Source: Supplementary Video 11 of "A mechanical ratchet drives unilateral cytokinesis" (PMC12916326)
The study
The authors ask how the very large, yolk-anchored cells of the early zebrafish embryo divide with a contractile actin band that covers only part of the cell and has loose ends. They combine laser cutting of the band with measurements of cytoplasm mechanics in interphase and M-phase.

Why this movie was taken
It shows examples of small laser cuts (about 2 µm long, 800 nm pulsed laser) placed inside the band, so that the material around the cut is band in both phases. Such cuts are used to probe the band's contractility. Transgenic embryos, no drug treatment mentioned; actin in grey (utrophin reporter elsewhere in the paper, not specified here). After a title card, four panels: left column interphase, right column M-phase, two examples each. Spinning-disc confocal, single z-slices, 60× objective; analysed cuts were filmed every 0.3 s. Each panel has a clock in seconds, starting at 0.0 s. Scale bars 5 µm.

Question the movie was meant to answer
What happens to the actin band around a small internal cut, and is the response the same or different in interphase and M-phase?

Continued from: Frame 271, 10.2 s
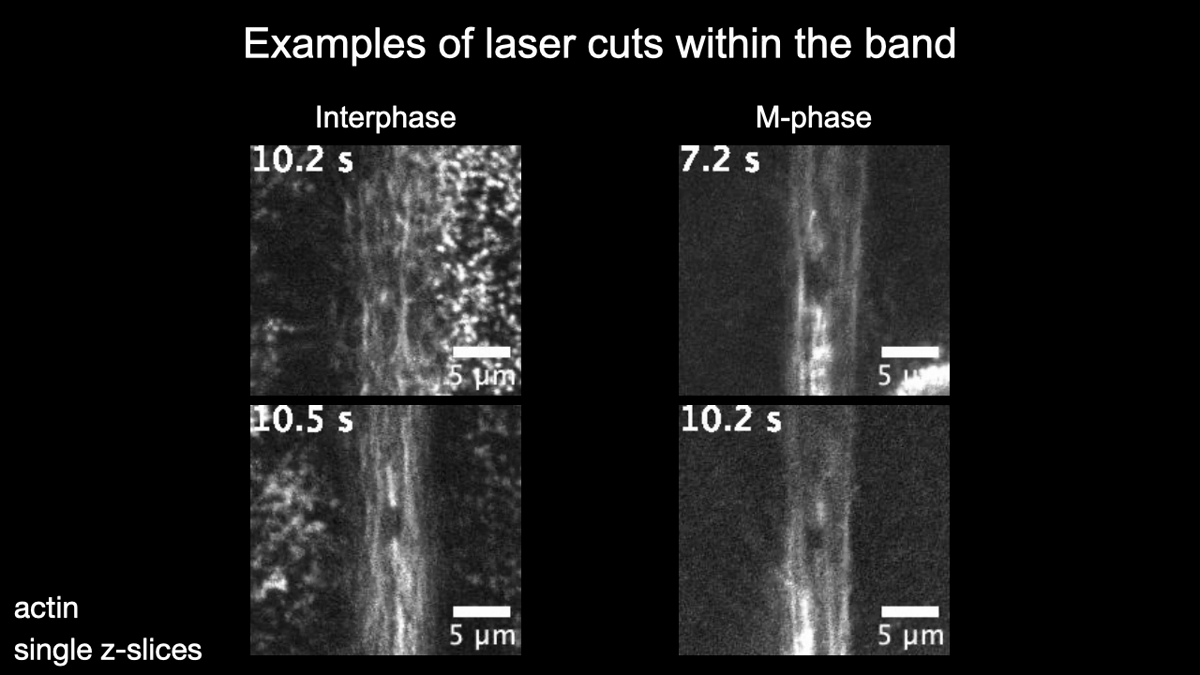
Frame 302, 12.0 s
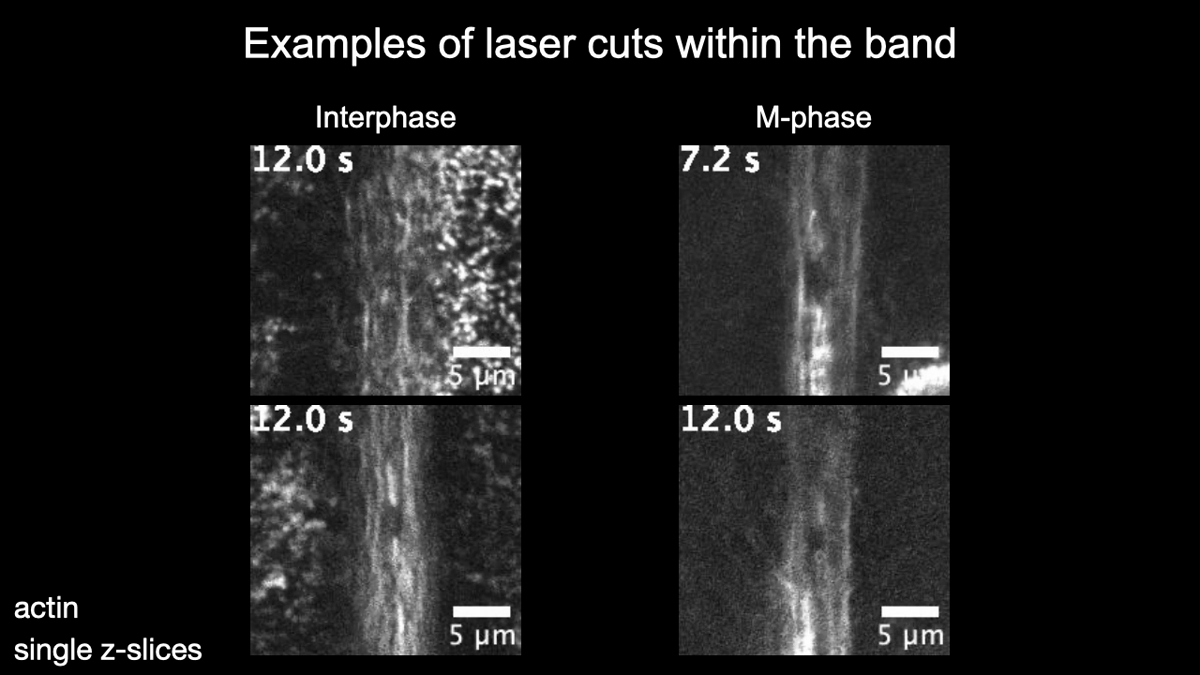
The cut bands remain in a slow, local rearrangement, with little further recoil and no cut bundle rejoined. Between 10.2 and 12.0 s the second interphase gap persists as a dark break about 3 µm long between the same two bright stumps. Its interior is slightly brighter than before, so any refilling there is slow. In the second M-phase band the gap is small and hard to delimit because actin dims along the whole band, which is now about a third fainter than at the start; bleaching or a tilt out of the optical plane accounts for this better than refilling, since the core of the gap has not brightened. The oblique strand at that band's margin persists.

In the first interphase band the gap is no longer darker than its flanks, although the bright stump of the severed bundle still stands apart. The neighbouring strand remains faintly continuous, and the forked bundle beyond it looks narrower and straighter. Crosslinkers or myosin may be zipping its branches together, though one branch leaving the optical plane would look similar.

Intact neighbours probably still carry the load in both phases. The first M-phase example, held at 7.2 s, adds nothing about late repair.

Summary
The early zebrafish embryo divides its large, yolk-anchored cells with an open-ended actin band whose bundles run lengthwise, probably pulled by myosin and held by crosslinks and attached cytoplasm. All four bands were intact at 0.0 to 0.3 s. Sideways image displacement then hid the response until about 1.2 s, when each band carried a dark slit about 2 µm across that interrupted identifiable bundles. By 3.0 s the slits had lengthened along the band from about 1.0 to 1.4 µm to 2.0 to 2.6 µm, so the cut ends parted under lengthwise tension. Opening slowed but continued to 6.6 s, reaching about 3.0 and 2.6 µm in the interphase bands, nearly 4 µm in the first M-phase band and 2 to 2.4 µm in the second, while flanking bundles stayed continuous and probably took up the load. In the first M-phase band material 6 µm away followed the recoil and the freed bundle crumpled. From about 8 to 12 s the gaps grew little. Faint actin refilled the first interphase gap, the second stayed open at about 3 µm, and the second M-phase gap lost contrast mainly because its band dimmed. No band snapped and no cut bundle rejoined. The first M-phase example ended at 7.2 s.

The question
The movie answers partly. A small internal cut opens by one to two and a half micrometres over several seconds, with intact neighbours on both sides, in interphase and M-phase alike; the frames from 1.2 to 6.6 s show this, with 3.0 s the clearest comparison. From 1.2 to 3.0 s the M-phase gaps open at about 0.6 to 0.7 µm per second and the interphase gaps at 0.3 to 0.5, and the first M-phase gap becomes the largest, but the second ends no longer than the interphase pair. This fits broadly similar contractility if drag within the band is also similar. Two examples per phase cannot establish equality, the moment of each cut is hidden, and so is the earliest recoil, most informative about tension, from about 0.6 to 1.2 s. The authors state in their reply to reviewers that recoil varies among cuts without a significant phase difference. Opening speed also depends on drag, so tension is not measured directly.

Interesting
1. Dense actin puncta flank both interphase bands, unevenly, while both M-phase surrounds are mostly smooth. The cortex may remodel with the cell cycle. Confidence is low to moderate, since focal plane and tilt matter; z-stacks following one embryo through both phases would test it.

2. Recoil spreads along the band: a bright actin spot about 6 µm from the first M-phase cut moves about 1 µm away from it by 7.2 s. Crosslinks probably transmit the loss of tension, while intact neighbours limit it; a much wider cut in another movie of the study shifts the band over more than 10 µm. Confidence is moderate, based mainly on one band; displacement mapping around cuts of different lengths, with crosslinker depletion, would test it.

3. The first interphase gap refills with diffuse actin while its severed ends stay apart and its surroundings stay sharp. A wider cut in another movie of the study refills in the same way, and a cortex-only cut fades without widening. Filaments may assemble in place rather than pull the ends together. Confidence is moderate for refilling and low for its mechanism; volumetric imaging with a myosin marker, bleach-only controls and actin-assembly inhibition would help.

